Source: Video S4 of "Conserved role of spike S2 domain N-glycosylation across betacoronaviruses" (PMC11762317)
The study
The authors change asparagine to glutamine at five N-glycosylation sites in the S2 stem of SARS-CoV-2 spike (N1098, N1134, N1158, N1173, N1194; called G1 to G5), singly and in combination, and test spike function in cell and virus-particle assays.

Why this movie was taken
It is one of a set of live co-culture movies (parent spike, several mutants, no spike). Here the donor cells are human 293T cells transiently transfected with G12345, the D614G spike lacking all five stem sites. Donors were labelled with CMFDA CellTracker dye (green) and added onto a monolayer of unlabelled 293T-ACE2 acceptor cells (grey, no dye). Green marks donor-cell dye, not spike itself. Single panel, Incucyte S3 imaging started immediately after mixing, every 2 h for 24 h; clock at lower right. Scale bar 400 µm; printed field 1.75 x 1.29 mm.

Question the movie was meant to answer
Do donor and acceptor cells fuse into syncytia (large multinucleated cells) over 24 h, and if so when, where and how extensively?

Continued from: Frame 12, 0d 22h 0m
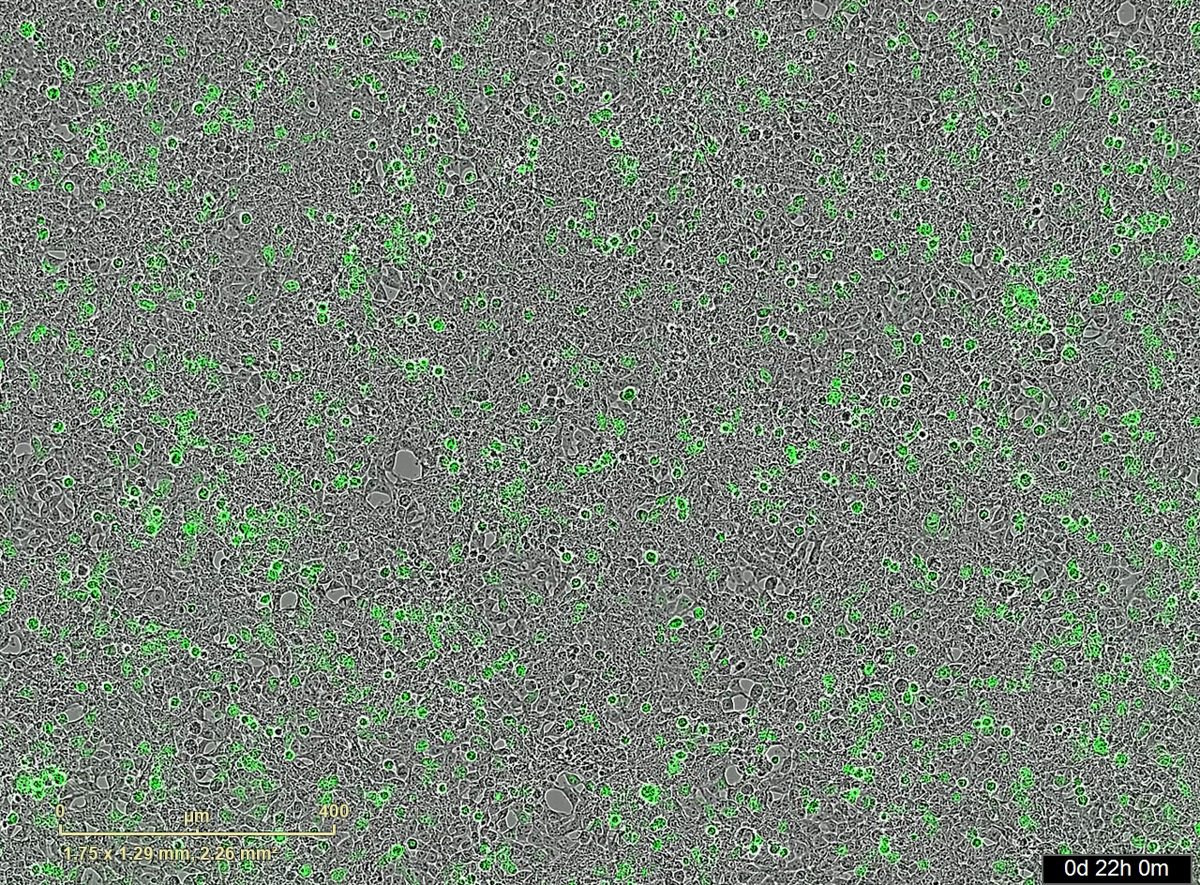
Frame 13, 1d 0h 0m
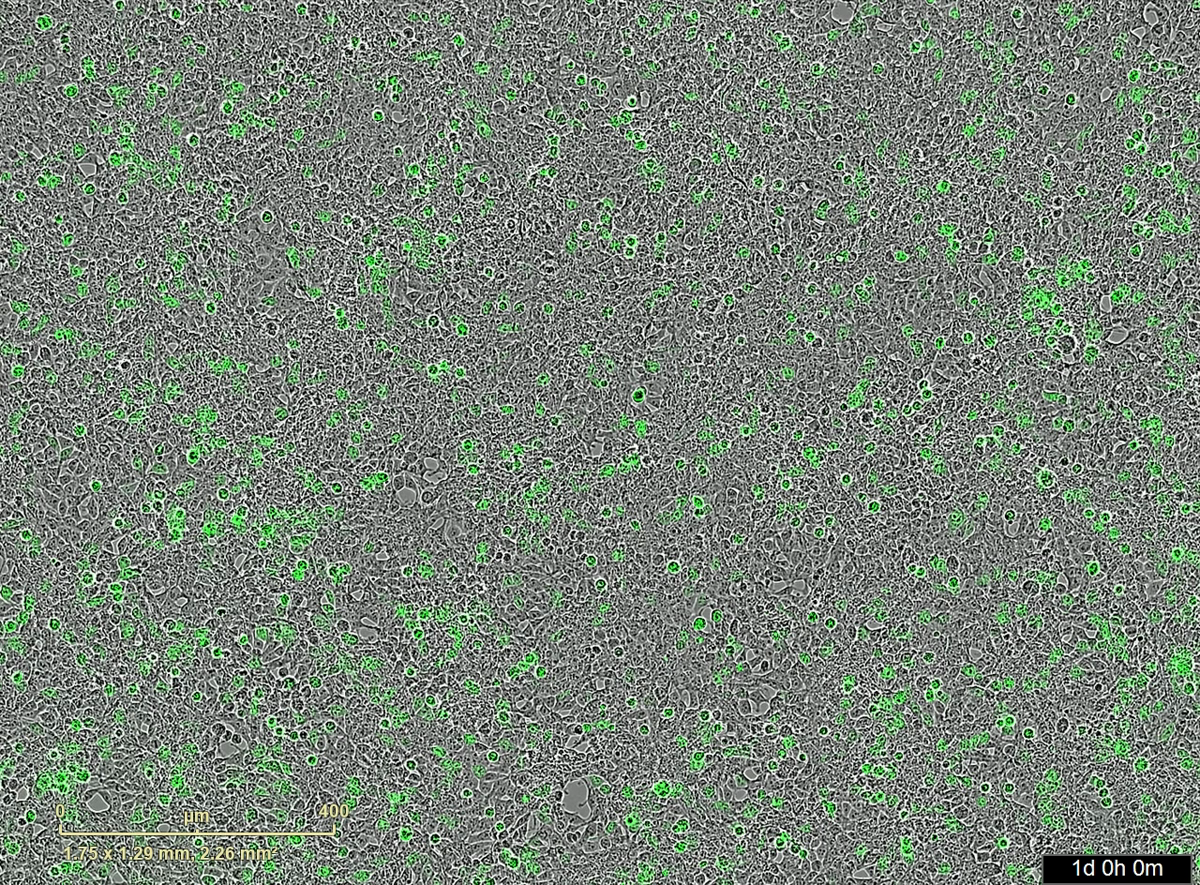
The co-culture ends at 24 h as a sheet of mostly individual cells, with no clear, expanding syncytium driven by G12345 spike. In the corner nearest the scale bar, the packed donors flatten slightly but keep distinct CMFDA-filled lobes. The large binucleate-looking donor on the opposite side stays near 45 µm, and the dense donor region remains a group of uneven patches. The bright body at the field edge does not expand beyond about 60–80 µm with its fringe, and stays ambiguous.

The central gap has been partly bridged by cells, leaving smaller openings, while one beside the corner cluster widens to about 35 µm. This turnover still suggests local contraction, cell loss and respreading.

Over 24 h, then, G12345 donors failed to produce extensive fusion despite prolonged contact. The companion movies support this: parent-spike donors make large, smooth, dye-filled bodies from 2–4 h that later pull open wide holes, whereas no-spike donors end as patchy, separate profiles much like these. Losing all five stem sites is thus associated with near-complete loss of visible fusion, although fusions of a few cells could be missed without a nuclear marker. Poor surface expression, processing or refolding could each be responsible; in other work, removing N1098 or N1173 alone lowered cleaved spike (PMC10891965).

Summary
Parent SARS-CoV-2 spike is known to fuse cells when S1 binds ACE2 and processed S2 refolds, pulling two membranes together. This co-culture asks whether S2 can still do so without its five stem glycans. At 0 h, G12345 donors lie as round, separate, CMFDA-filled cells on a gapped acceptor sheet. Gaps shrink from about 6% of the field to about 0.2% by 4 h, probably through acceptor re-expansion and donor spreading, so contact is extensive. From 6 to 24 h more donors flatten and their dye looks patchier, while a minority stay round and bright. Labelled patches become more numerous and reach about 130 µm by 16–18 h, but they assemble from neighbouring donors, stay uneven and do not keep expanding. One compact patch traces back to a donor already about 28 µm across at mixing. Small gaps open and close until 24 h without large fused cells beside them. The co-culture therefore ends as mostly individual cells, with no clear, expanding syncytium.

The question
I saw no clear syncytium at any time or place over 24 h, so G12345 donors did not drive extensive fusion here. The companion movies make this fairly firm. Parent-spike donors form smooth, dye-filled bodies by 2–4 h, many over 100 µm later, and then tear large holes in the sheet; no-spike donors look much like G12345, with even longer labelled bands. The same smooth texture is essentially absent here after 4 h. The parent culture began with a sparser sheet, so it is not a perfectly matched comparison. Whether fusion was wholly absent is answered only partly: without a nuclear marker, fusions of a few cells could pass for donor clusters, and a bright 60–70 µm body at the field edge from 20 h stays ambiguous. The comparison links the defect to the five-site mutant, but the movie cannot show whether expression, processing or refolding failed. In other work, removing N1098 or N1173 alone lowered cleaved spike (PMC10891965), so poor processing is one candidate.

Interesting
First, the sheet nearly closes its gaps by about 6 h, then keeps opening and resealing small ones. Small gaps also appear late in the no-spike movie, so contraction, cell death or weak 293T adhesion is likelier than spike; I am confident of the turnover, not its cause. A death dye and a membrane marker would help.

Second, the oversized donor shows two dark, probably nuclear, spots once it flattens. It may have been binucleate before mixing, or donors may have fused or failed to divide earlier. I am fairly sure its size predates contact with acceptors, but not how it arose. Labelled donor nuclei at 0 h would tell, and would set a baseline for counting syncytia.

Third, CMFDA becomes granular as donors flatten. No-spike donors do the same and total displayed signal does not fall, so thinning, uptake into vesicles or image processing is likelier than fusion or dye loss. My confidence in any one cause is low. Acceptors with a second dye and labelled nuclei, or a split reporter, would detect true mixing.

